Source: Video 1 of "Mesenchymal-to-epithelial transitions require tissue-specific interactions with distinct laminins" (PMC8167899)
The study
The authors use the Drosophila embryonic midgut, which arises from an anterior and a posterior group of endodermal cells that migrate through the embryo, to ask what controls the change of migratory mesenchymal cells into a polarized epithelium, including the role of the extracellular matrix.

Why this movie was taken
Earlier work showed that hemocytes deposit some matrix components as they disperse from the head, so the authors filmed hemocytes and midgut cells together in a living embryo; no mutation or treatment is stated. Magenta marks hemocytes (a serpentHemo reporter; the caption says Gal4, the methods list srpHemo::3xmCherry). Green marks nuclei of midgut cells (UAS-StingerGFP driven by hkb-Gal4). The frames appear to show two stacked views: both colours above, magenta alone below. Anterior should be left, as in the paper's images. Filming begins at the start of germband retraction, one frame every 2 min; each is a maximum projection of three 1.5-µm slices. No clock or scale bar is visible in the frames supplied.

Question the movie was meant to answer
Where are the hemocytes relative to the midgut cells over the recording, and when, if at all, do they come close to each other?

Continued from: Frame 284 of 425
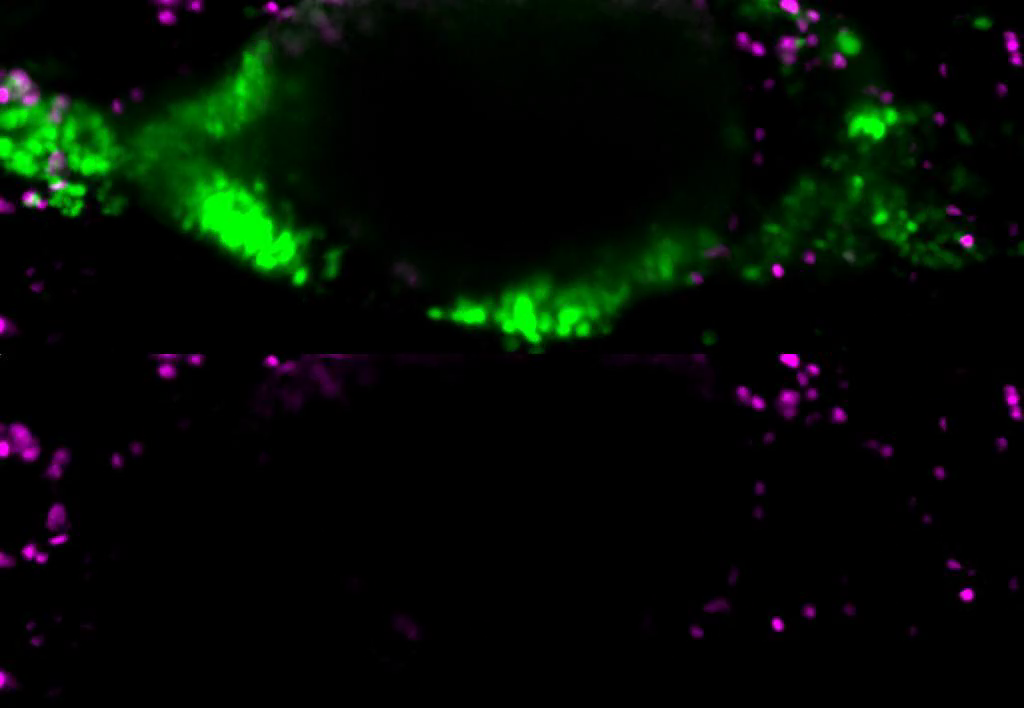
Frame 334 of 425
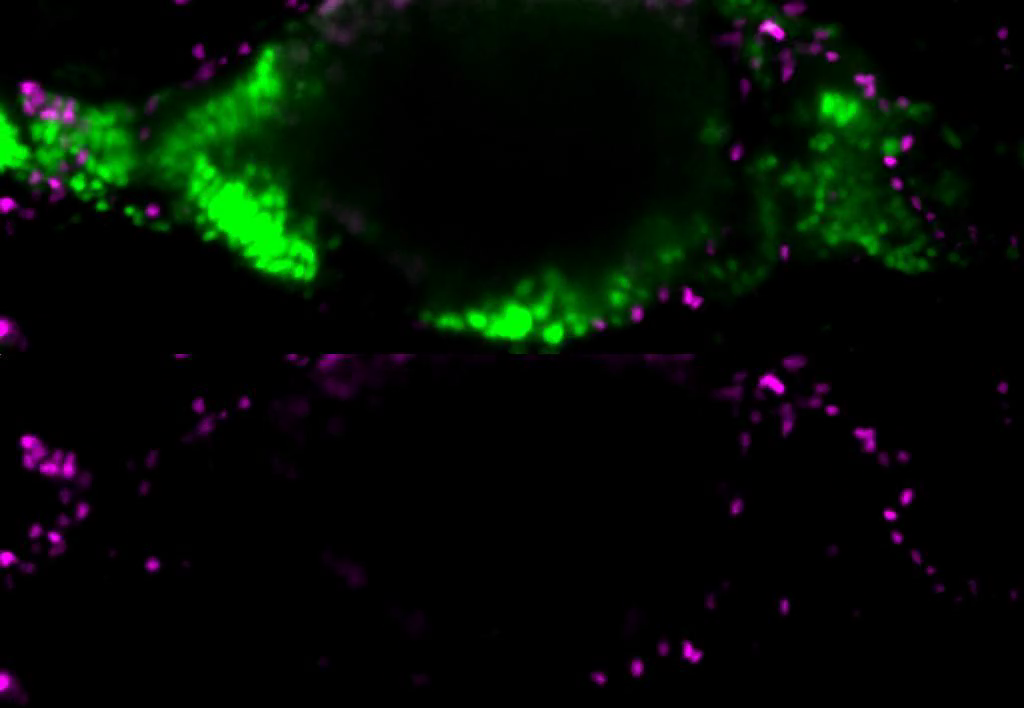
Hemocytes now gather along the outer, non-yolk side of both midgut populations as the gut cells reorganize nearly in place. Over these 28 minutes, those at the posterior strand's trailing edge extend forward into a spaced row along its ventral border. Others form a file outside the anterior dorsal arm, and late on a chain lines the posterior cluster. This is the side facing visceral mesoderm, where the epithelium's basal surface normally forms, so they could supply matrix there, although unlabelled mesoderm may still separate them.

Both fronts now receive their first clear hemocyte neighbours, each only briefly. In the first third a bright hemocyte sits against the underside of the posterior front's tip for about 4 minutes, then vanishes; mid-interval one appears just outside the anterior front for a similar time. Such short stays suggest patrolling cells passing through the slices rather than residents.

The anterior group absorbs its separated leaders, and its blunt tip shows slanted, parallel nuclei again, partly restoring the case for columnar organization. Neither front clearly advances. The posterior scattered nuclei compact into a cluster that separates from the strand, so their closer link with it does not last; a thin, curved strip of nuclei lies between them.

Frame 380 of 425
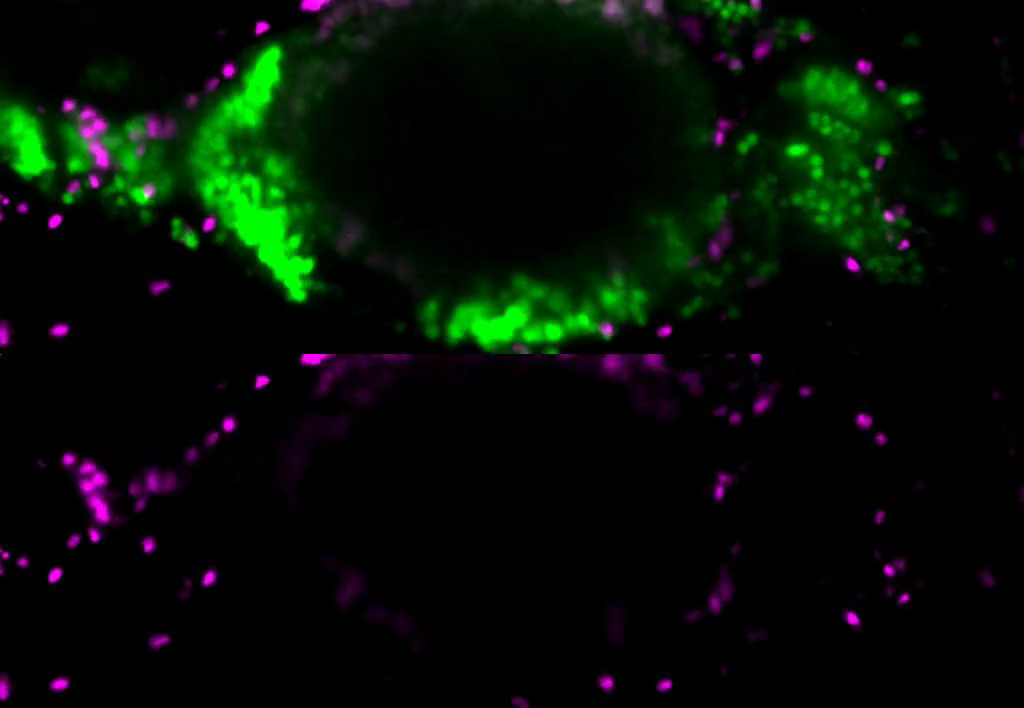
The midgut cells now spread along the yolk surface rather than advance. Over these 26 minutes the anterior group's head-side funnel shortens into a thinner crescent as the dorsal and ventral arms become continuous across the front of the yolk. The head-side cluster shifts tailward too, so head involution may contribute. The posterior strand's tapered front becomes blunt and thick, and nuclei fill in behind it. In other work the visceral mesoderm expands dorsally and ventrally and the endoderm follows to enclose the yolk (PMC9281564); this spreading fits that step, but the mesoderm is unlabelled and nuclei cannot show polarity. The gap persists in these slices.

Hemocytes make a brighter file outside the anterior dorsal arm, and one reaches the outer side of the ventral arm at the end. The row beneath the posterior strand thins to a few changing cells, and late on one lies farther forward, beneath the strand's leading half, for several minutes before fading. Others gather at the yolk's posterior side, near the strand's trailing end. Hemocytes therefore probably patrol the outer surface rather than settle there, making intermittent close approaches that could still deliver matrix.

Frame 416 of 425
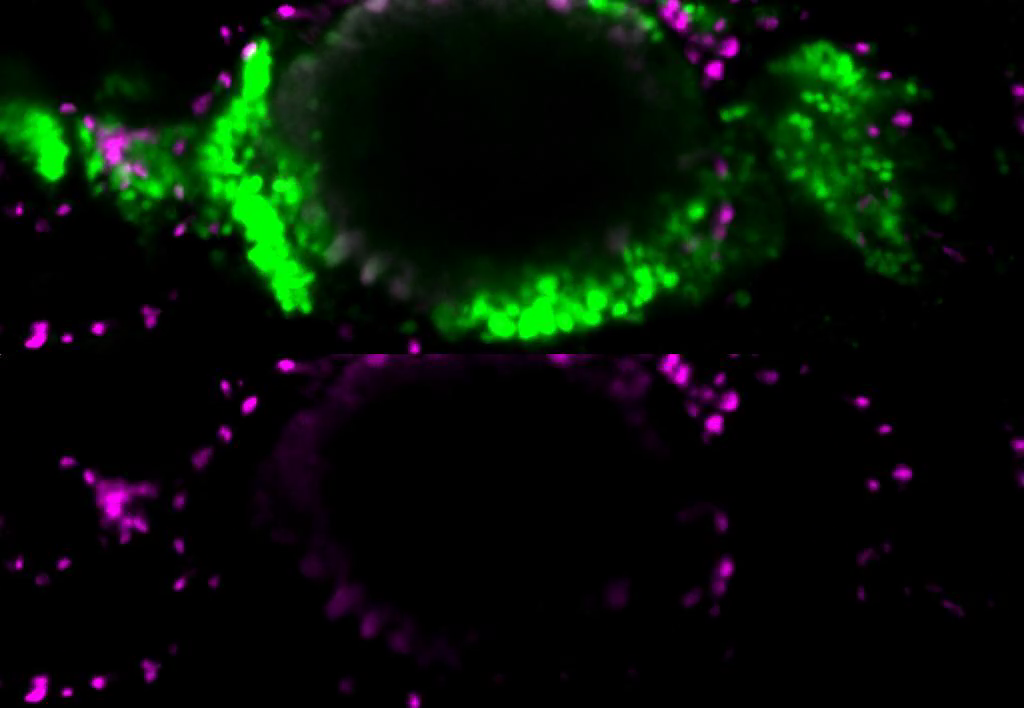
The midgut cells keep thinning into a layer around the yolk. Over these 20 minutes the anterior crescent flattens into a straighter, narrower band, with a few nuclei now on its yolk-facing side. The posterior strand extends as a fuller arc up the yolk's posterior surface, and its StingerGFP nuclei become more distinctly spaced. Late on, a short strip of nuclei appears along the dorsal posterior yolk, perhaps another part of the sheet entering these slices. The ventral gap still does not close, so spreading, not frontal advance, dominates.

Hemocytes remain mobile on the outer side. A short row forms between the crescent and the head-side cluster, one reaches the dorsal arm's tip, and several gather late at the yolk's dorsal posterior corner. Those beneath the posterior strand come and go and have left its rear half by the end, consistent with intermittent contact. One crosses beneath the ventral gap toward the head early on, a dim one lies near the anterior front late, and in the last frame a bright one sits just beneath the posterior front. A separate ventral row nearer the head may follow the nerve cord. The spaced patches on the yolk in the gap brighten but barely move and appear in both channels, favouring autofluorescence over hemocytes.

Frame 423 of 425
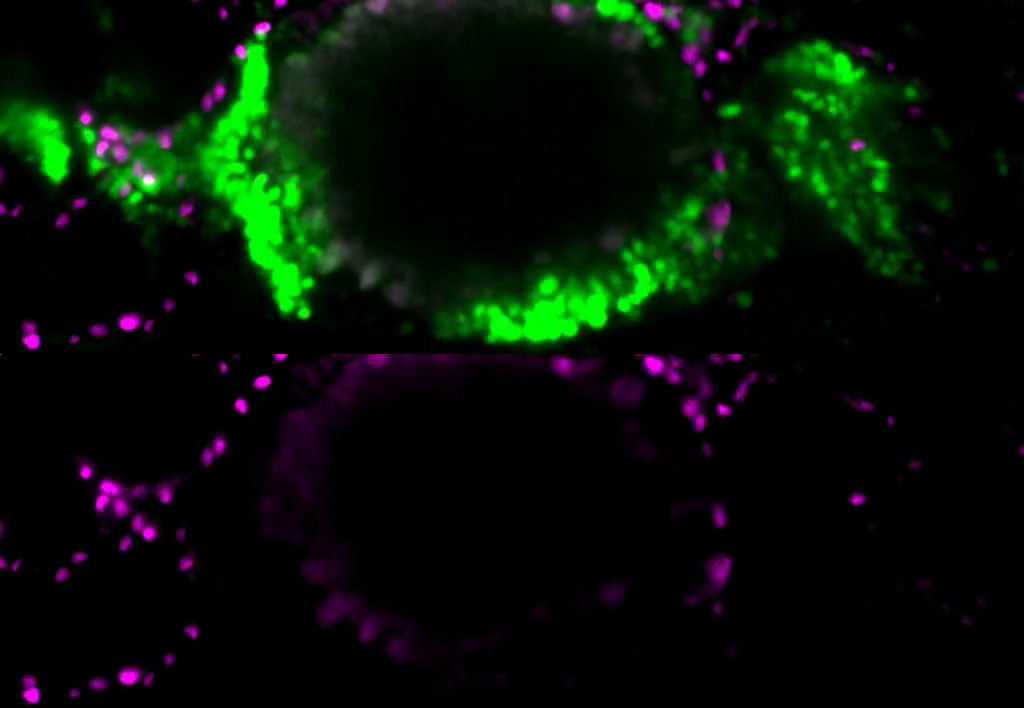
The midgut cells hold their new arrangement over these last 4 minutes while hemocytes keep moving around them. The anterior crescent and the posterior arc stay in place, and the ventral gap remains open in these slices. The sheet is therefore changing much more slowly than the hemocytes.

The blurred clump in the head-side cluster resolves into separate hemocytes, one overlapping StingerGFP, which may be engulfment or only overlap in projection. Others are strung along the outer side of the anterior dorsal arm, and the one at its tip shifts just off it. The bright hemocyte beneath the posterior front is gone by the end, another visit of only minutes. At the posterior strand's trailing end, neighbouring hemocytes merge into one larger patch, while those at the dorsal posterior corner rearrange, some elongating as crawling cells do. The ventral row near the head bends toward the anterior front but stops short.

Across the recording, close approaches came mainly after the posterior cells stopped advancing, along outer surfaces. Hemocytes could thus supply matrix during reorganization, although deposition itself is unlabelled here.

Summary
The midgut forms from two endodermal populations that, as known from other work, migrate over visceral mesoderm and become epithelium around the yolk. Here the posterior cells did most of the approaching. Their StingerGFP nuclei rounded the posterior bend and formed a headward tongue by 54 min (frame 98), while germband retraction carried the other end tailward at a similar speed. The anterior tip advanced only early. The posterior front slowed from about 60 min, followers filled in behind it, and it stopped at about 88 min (shortly after frame 155), before retraction ended at about 105 min. Both groups then compacted and probably continued epithelial reorganization, though nuclei alone cannot show polarity. From about 186 to 236 min they spread as thinner layers along the yolk, leaving a ventral gap in these slices. Hemocytes dispersed from head and tail, then moved along outer gut surfaces. The 425 frames contain only 119 distinct images, each shown three or four times, so at 2 min per image the recording lasts 236 min and retraction takes a normal time.

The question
The movie largely answers it for this plane. Hemocytes start mainly around the head, beside the anterior group, and near the head-facing end of the posterior group (frame 1), so proximity is not wholly late. The posterior migrating front has no clear hemocyte neighbour while it advances (frames 41–155, 22–86 min). Dim hemocytes first approach its trailing part at about 84–92 min (around frame 155), as the front stops. Closer association comes later: intermittent at the strand's rear and underside at about 110–160 min, a row beneath it by frame 334 (186 min), and hemocytes along the anterior dorsal arm through frame 423 (236 min). The posterior front gets its first clear neighbour at 164–168 min (about frames 294–301), some 75 min after stopping, and the anterior front at about 174–176 min; both visits last only minutes. Three thin slices can miss neighbours, and nuclear labelling cannot establish contact, matrix deposition or when polarity begins.

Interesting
1. The posterior front slows, and stops, long before any clear hemocyte reaches it, while followers close a sparse stretch behind it. Local hemocyte contact is therefore unlikely to be the stop signal, and any matrix used in migration was probably supplied by other cells or laid down earlier; laminins also come from fat body and other tissues (PMC5695906), and visceral mesoderm is reported to provide laminin and netrin cues (PMC9281564). Substrate, crowding or meeting the anterior group outside these slices could stop the front. Confidence is moderate. Ablating hemocytes and tracking the leaders in full-depth stacks would test this.

2. The two populations behave unequally: the anterior tip stalls while the posterior cells travel far, and the gap persists. In wild-type embryos the two rudiments meet on the left and right sides by about mid-retraction (PMC4365492), and the layer later encloses the yolk as it spreads dorsally and ventrally (PMC9281564), so they probably meet outside these slices. The asymmetry is fairly certain in this plane; its cause is not. Light-sheet imaging with labelled visceral mesoderm and several embryos would test this.

3. Individual hemocytes overlap StingerGFP near the posterior group at about 58–66 min (around frame 116) and in the head-side cluster at frame 423. They may be engulfing dying cells, but projection overlap is equally plausible; confidence is low. Single-slice imaging with membrane and caspase reporters, or blocking apoptosis, would test this.

